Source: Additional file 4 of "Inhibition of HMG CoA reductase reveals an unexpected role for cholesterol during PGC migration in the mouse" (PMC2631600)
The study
The authors culture slices of mouse embryo and use statins, drugs that inhibit the enzyme HMG CoA reductase (needed to make cholesterol and isoprenoids), to test whether this pathway matters for primordial germ cells, the precursors of sperm and eggs. In the mouse embryo these cells normally move from the gut to the genital ridges between embryonic day 9.5 and 10.5.

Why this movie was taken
It is the drug-treated film, paired with a film of control tissue (Additional file 3). A transverse slice about two somites thick, cut from the trunk of an E9.5 embryo carrying the Oct4:ΔPE:GFP germ cell marker (green), is cultured at 37°C in cholesterol-free medium with 10 µM atorvastatin. Single panel. Each frame is a single confocal optical section, so cells can move out of focus; one frame every 9 min, 100 frames, about 15 h. No scale bar or clock is printed in the frames.

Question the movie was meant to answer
How do the germ cells behave over time, in number, appearance, position and movement, when the tissue is cultured with atorvastatin?

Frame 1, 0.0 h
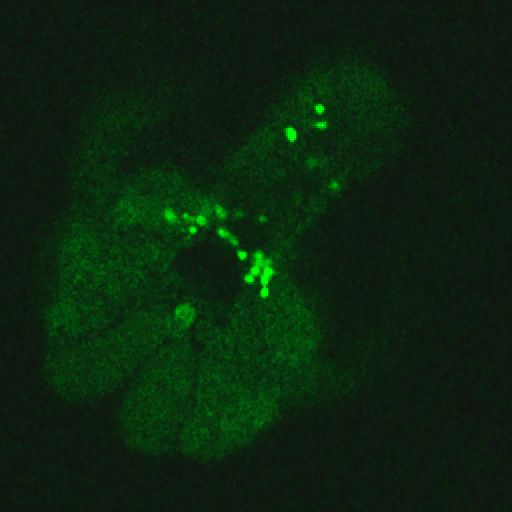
The system is a germ cell population in transit between the gut and the future gonads. At E9.5 mouse primordial germ cells leave the hindgut, cross the mesentery and dorsal body wall, and split left and right into the genital ridges. In other work, this crawling depends on guidance and survival signals from surrounding tissue, including SDF1 (CXCL12) and Kit ligand, and midline stragglers normally die. Atorvastatin blocks mevalonate synthesis, so it should deplete both cholesterol and the isoprenoids that anchor Rho-family GTPases to membranes. The film therefore tests whether germ cells, or the tissue guiding them, need this pathway for movement or survival.

At the start many germ cells have already left the gut. Roughly twenty Oct4:ΔPE:GFP-positive cells form an arc ventral to a dark cavity, probably the dorsal aorta, with a compact cluster on one side and a looser group on the other, near where the ridges should form. About five remain in the protruding lobe, probably the gut and its mesentery, two of them dim, perhaps because they lie out of focus. Most are bright and compact, so they appear healthy. The weaker ring dorsal to the cavity may be the notochord rather than germ cells. One frame cannot show motility.

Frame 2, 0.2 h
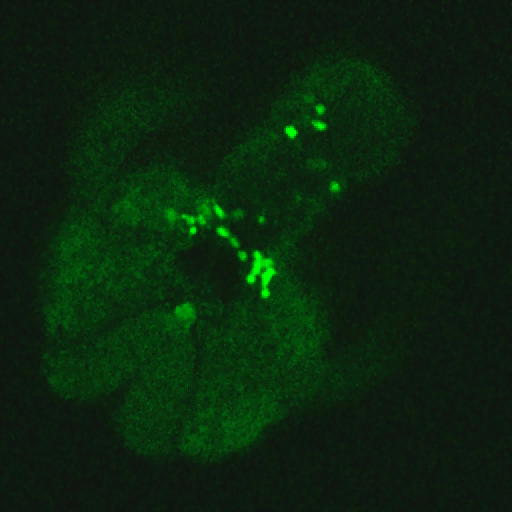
The germ cells keep their arrangement over this single 9-minute interval. The compact cluster beside the aorta, the chain along its ventral wall and the cells in the gut lobe can all be matched one to one, and none has clearly travelled more than a fraction of its own diameter.

Some cells do change outline: in the looser group a few look more drawn out. This could be early protrusive activity, but it could also be a different slice through the same cells. The slice is probably still settling, because the presumed notochord now appears filled rather than ring-like and the tissue edges have shifted slightly. The dimming of the outermost cell in the loose group and the brightening of one in the gut lobe are therefore more likely focus changes than death or altered Oct4 reporter activity.

An early lack of displacement says little about atorvastatin, since existing cholesterol and already prenylated GTPases should outlast the first minutes of enzyme block.

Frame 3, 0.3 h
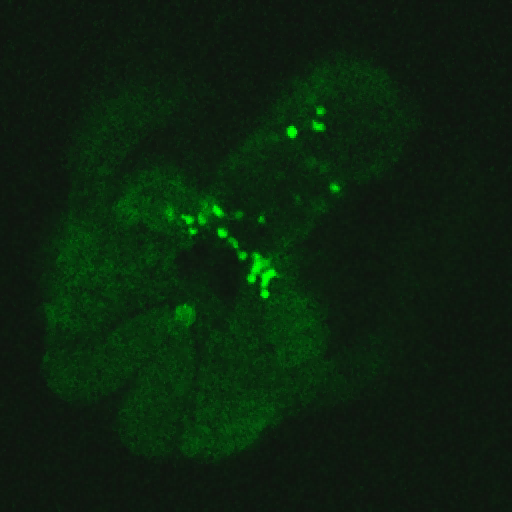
The germ cells again hold their places: the compact cluster beside the aorta, the chain along its ventral wall and the bright cells in the gut lobe all match one to one with the previous frame, with no directed step toward either ridge. The first cell of the chain and the leftmost bright cell in the gut lobe now look rounder, while the cluster's outer edge is slightly reshaped. The drawn-out outlines noted earlier were therefore at least partly transient. They may reflect brief protrusion and retraction without net travel, or simply a changing optical section through each cell.

The faint cells in the gut lobe have weakened further, but the presumed notochord has also changed texture, so a small focus shift explains this better than death. The cluster cells stay in contact and bright, with no fragmentation, so nothing yet suggests a toxic effect of atorvastatin.

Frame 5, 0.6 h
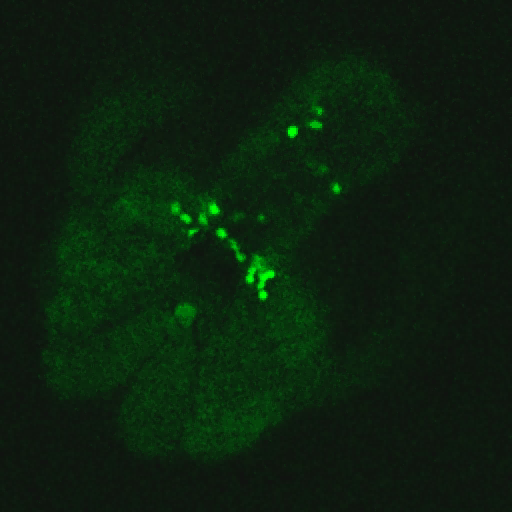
The germ cells are changing shape without advancing, which fits local probing rather than directed migration toward the ridges. In the loose group, the small cell nearest the aorta goes from rounded to flattened to wedge-shaped over 18 minutes, probably as it extends a protrusion. The outermost cell sharpens and shifts by somewhat over half a cell diameter, toward the gut side rather than outward, and its neighbour moves outward to close the gap. The pair is therefore converging, not heading for the ridge together. In the chain, two neighbours now look drawn out and joined end to end.

The compact cluster loses brightness on its gut-facing side, and its individual cells become easier to tell apart. This could be slight loosening of contacts, but the clefts beside the presumed neural tube and the aortic cavity also blur, so the optical plane has probably moved a little through the tissue. The gut-lobe cells stay in place.

If the shape changes are real, the actin machinery is still working, as expected before atorvastatin has had time to deplete prenylated GTPases. No cell fragments.

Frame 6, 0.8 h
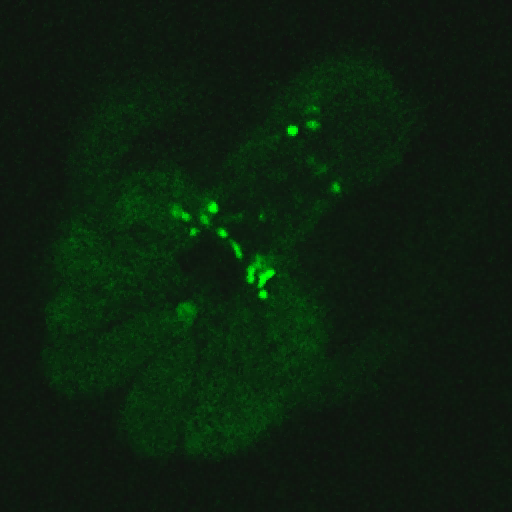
The germ cells keep remodelling their outlines while staying put, so shape change remains uncoupled from travel. In the loose group, the small cell nearest the aorta has lost its wedge shape and rounded up in the same spot, as expected if it pulled back a short protrusion without gaining traction. The outermost cell moves by less than half a diameter to touch its neighbour, but it also dims and broadens, so it may partly be leaving the optical plane.

In the chain, the two joined cells now form one smooth, slightly shorter streak. They were resolved as two bodies in every frame up to 0.6 h, so they are probably pressed tightly together, unless one has slipped out of the optical plane and the other has stretched.

The compact cluster keeps its position and its cells stay in contact, which argues against the loosening suggested earlier. Two gut-lobe cells dim beside one that stays bright, more likely through focus than death. A drug effect is not yet distinguishable.

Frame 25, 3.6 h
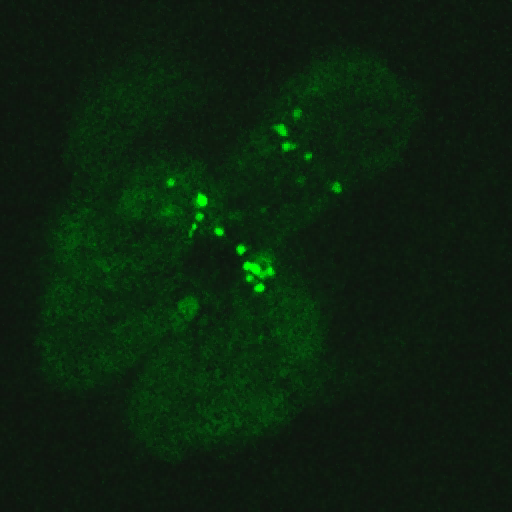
The germ cells are now repositioning, though slowly and without a coordinated advance. In the loose group, the inner member of the outer pair has slid past its partner and travelled three to four cell diameters, roughly one diameter per hour, to the edge of the presumed genital ridge, while the partner has faded in place, probably out of focus. The brightest cell shifts by about one and a half diameters the same way. Several gut-lobe cells also sit closer to one side, though identities are uncertain and tissue reshaping may contribute. The notochord and one gut-lobe cell barely move, so simple slice drift cannot explain all of this. My earlier view that shape change was uncoupled from travel no longer holds for every cell.

The chain's streak gives way to rounder cells, and a row beside the aorta draws into the cluster over the last half hour, as if adhesion favours clumping. The small aortic cell split into two or more specks by about 1.7 h and is now a beaded thread, so early fragmentation is likelier than stretching. It is probably an isolated death, since most others stay bright. Enough actin control and survival signalling therefore probably persists in most cells, and no clear atorvastatin effect is visible.

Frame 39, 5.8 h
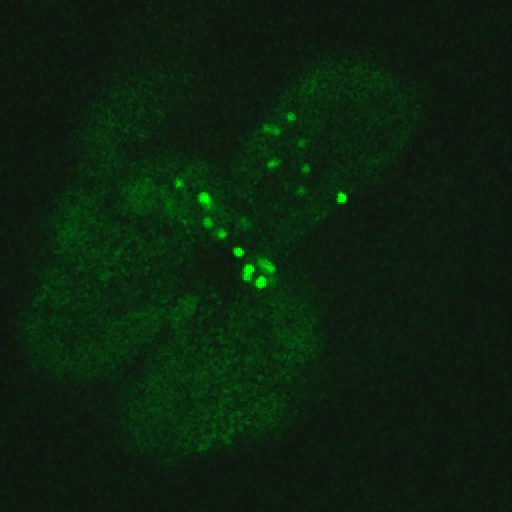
The germ cells are still making small local moves, but those bordering the aorta are not advancing into the ridges. They now form a nearly straight file of mostly rounded cells. The outermost has stopped advancing and sits within about two-thirds of a diameter of its 3.6 h position, slightly nearer the midline, so its earlier move outward was not the start of sustained colonisation.

The cluster first tightens, taking in its satellite cell, then opens into about three clumps in the last half hour. Contacts are probably turning over, although the notochord's fading shows that the focal plane has shifted, so fewer visible cells need not mean death. The beaded, thread-like cell comes apart into separate specks that fade one after another until none is clear by 5.0 h. This makes it the best candidate so far for a germ cell death.

In the gut lobe, one elongated cell moves roughly two diameters toward the body wall. Its neighbours shift less, so slice deformation explains only part of this, and some motility survives. Weak directional progress could reflect falling prenylation or lost guidance; without the control, atorvastatin cannot be blamed.

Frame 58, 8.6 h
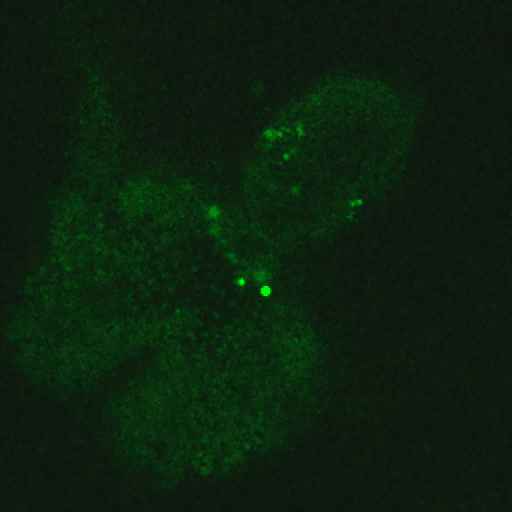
The germ cell population is now collapsing, most likely through cell death, with no sign of the cells reaching the ridges. In the gut lobe, whole rounded cells have given way to groups of small specks, and the bright cell at the lobe's edge breaks into two or three pieces, as expected of apoptotic fragmentation. The file beside the aorta fades to a dim, blurred string, and the cluster shrinks to one bright, compact cell, a smaller one and a faint haze. A shifted focal plane could explain the dimming, but not so many cells breaking up in separate places. The remaining cells show no sustained travel.

My 3.6 h inference of persisting survival signalling no longer holds for most cells. The delay would suit gradual loss of isoprenoids and prenylated GTPases under atorvastatin, acting on germ cells or on the tissue supporting them. The surrounding tissue keeps its overall form, so the slice has not disintegrated, but general culture decline can be excluded only with the control.

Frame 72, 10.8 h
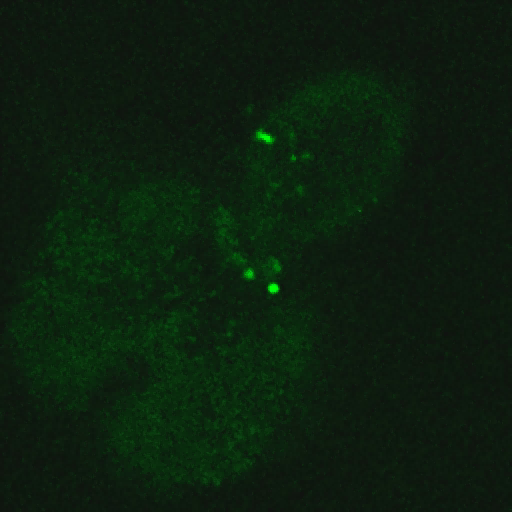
The germ cell population keeps dwindling, with none settling in a ridge, but not every remaining cell is still. The brightest cell of the former cluster stays round, smooth and almost fixed. From 9.1 h the haze beside it resolves into a second bright cell, which the small body of 8.6 h appears to join by about 10 h. This second cell shifts by just over one diameter toward the file beside the aorta between 9.5 and 10.3 h, while the brightest cell barely moves, so whole-slice drift does not explain it; weak crawling or local tissue shift might. The brightest cell may be a motionless survivor or a condensed dying cell that still holds GFP. The fragments on the far side of the gut lobe fade almost completely, as expected if apoptotic debris is being cleared, while the file is now a hazy band.

At the lobe's near edge, a dim cell lying among specks brightens and elongates, becoming clearly two-part by 10.3 h. Division, fragmentation or two abutting cells coming into focus could all do this, so my 8.6 h note probably overstated the losses there. A bright body appears just outside that edge at 10.2 h and is faint from the next frame, perhaps an extruded cell or debris. The dorsal tissue also fades, so slice decline or flattening may contribute alongside any isoprenoid depletion.

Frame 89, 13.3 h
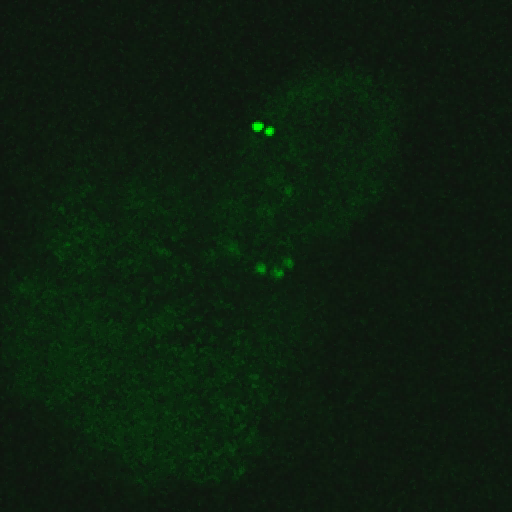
The remaining germ cells are few, and none has colonised a ridge, yet some still change position. In the former cluster, the very bright, smooth cell I could not classify at 10.8 h stays in place but loses more than half its signal after about 11.4 h, until it looks much like its neighbours. Fading in place could mean that it is dying and losing GFP, or only that it is leaving the optical plane. Between 12.0 and 13.3 h the cell nearer the aorta moves almost two diameters toward it, halving the gap between them, while the pair at the gut lobe hardly shifts. That suggests weak residual motility or local tissue compaction, not homing. A third, dimmer cell lies on the gut-facing side, where small bright bodies flash into view at 12.0 and 12.4 h, probably debris crossing the optical plane.

The two-part body at the gut lobe's edge separates into two bright, smooth spheres by about 11.5 h. Each is about as large as the germ cells at the start. They could be rounded survivors, daughters of a division or condensed dying cells.

The file beside the aorta is reduced to one blurred cell, and the gut-lobe specks have mostly disappeared, consistent with debris clearance. The dorsal tissue has lost its notch and dimmed, so slice flattening or a focus shift contributes. Isoprenoid depletion fits this loss, but the control must separate it from culture decline.

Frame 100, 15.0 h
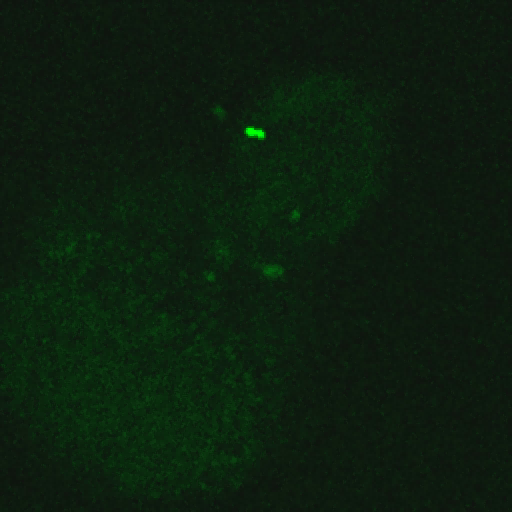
The germ cell population ends the film nearly gone, with no visible cell crawling into a ridge. In the former cluster, the approach seen at 13.3 h ends in contact: the two nearer cells merge into one dim body by 14.1 h, beside a small neighbour that disappears by 14.8 h. The merged body is about two cells long, so two abutting cells blurred by focus are the simplest reading, although dying cells may be collapsing together. Their slow convergence without separation would also fit tissue compaction.

The two bright spheres at the gut lobe's edge touch again and pivot about each other, but extend no visible protrusions and stay on the lobe's margin. They are smooth and about the size of the original cells, so they could be condensed dying cells or rounded, immobile survivors; the reporter cannot distinguish these. At 14.8 h a faint body comes into view outside the lobe, a few diameters from the pair, probably shed debris or an extruded cell. The few specks near the aorta and in the lobe stay almost still after 14.2 h.

Both tissue lobes persist, so the germ cell loss is not simple slice disintegration. Lost prenylation or survival support under atorvastatin could explain it, but only the control can attribute it to the drug.

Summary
Mouse germ cells reach the genital ridges by crawling, which requires actin control, guidance and survival signals from surrounding tissue. Atorvastatin should gradually deplete cholesterol and the isoprenoids that anchor Rho-family GTPases. At 0 h, about 25 Oct4:ΔPE:GFP-positive cells lay mainly ventral to the presumed aorta, with about five in the gut lobe. Through 0.8 h they changed outline with little travel. By 3.6 h a few had moved one to nearly four cell diameters, while the cluster stayed bright and compact. The outward move of one cell was not sustained, and one cell beside the aorta broke into specks between about 1.7 and 5.0 h. At 5.8 h a gut-lobe cell was still moving.

Between about 6 and 9 h the population collapsed: signal in the cluster, the file beside the aorta and the gut lobe each fell to half its early value between 6.7 and 7.4 h, and several cells gave way to specks. By 10.8 h only a few bright bodies remained, and by 15.0 h one bright pair and a few faint bodies. The bright reporter area ended near 10% of its starting value. Death probably explains much of the loss, but focus shifts and tissue flattening contribute. Slow isoprenoid depletion would fit the delay.

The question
With atorvastatin, the germ cells make short, poorly sustained movements, form or keep clumps, then largely disappear; none visibly settles in a ridge. A few late survivors or remnants still shift by one to two diameters. In the control film the bright reporter area is about 90% of its starting value after 15 h, and many cells stay bright, variably shaped and rearranging in a stream. Over the first 6 h, control cells shift by about 0.5 to 0.6 cell diameters per 45 min, against about 0.3 with the drug, although crowding makes the control tracks less certain. The contrast supports a drug effect on both persistence and movement. It rests on one slice of each kind, cut at different planes, and one control group near a ridge also fades by about 10 h, so culture or focus loss is not absent there. Death lacks a specific marker, and cells leave the single optical plane.

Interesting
First, the cluster stays bright for hours, then fails within roughly three hours, while the gut-lobe cells and the aortic file fail at a similar time. This could reflect a shared threshold of prenylation or survival signalling, with the early fragmenting cell as an exception. In T cells lacking HMG CoA reductase, mevalonate or geranylgeranyl pyrophosphate prevents death but cholesterol does not (PMC5520735). I am moderately confident of the timing but not the cause. Add mevalonate, geranylgeranyl pyrophosphate or cholesterol separately, with a caspase reporter and z-stacks.

Second, a dim cell at the gut lobe's edge brightens and elongates after 9 h and resolves into two bright spheres, each about the size of a normal germ cell, that stay together to 15.0 h. A body flashes bright just outside the lobe at 10.2 h and then stays faint for over two hours, and another appears farther out at 14.8 h. The pair may be daughters of a late division, rounded survivors or condensed dying cells, and the outside bodies may be extruded cells. Confidence is low; a membrane label, a histone marker and a death dye would tell.

Third, the aortic cavity narrows by 3.6 h and is unrecognisable by 10.8 h, while the dorsal lobes lose definition. The control cavity also disappears, by about 4.5 h, and its dorsal tissue also dims, so this is probably slice culture and flattening or focal change rather than atorvastatin, and it does not by itself explain the germ cell loss. Somatic viability and three-dimensional shape should still be compared, because the drug could act through the tissue that supports the germ cells.

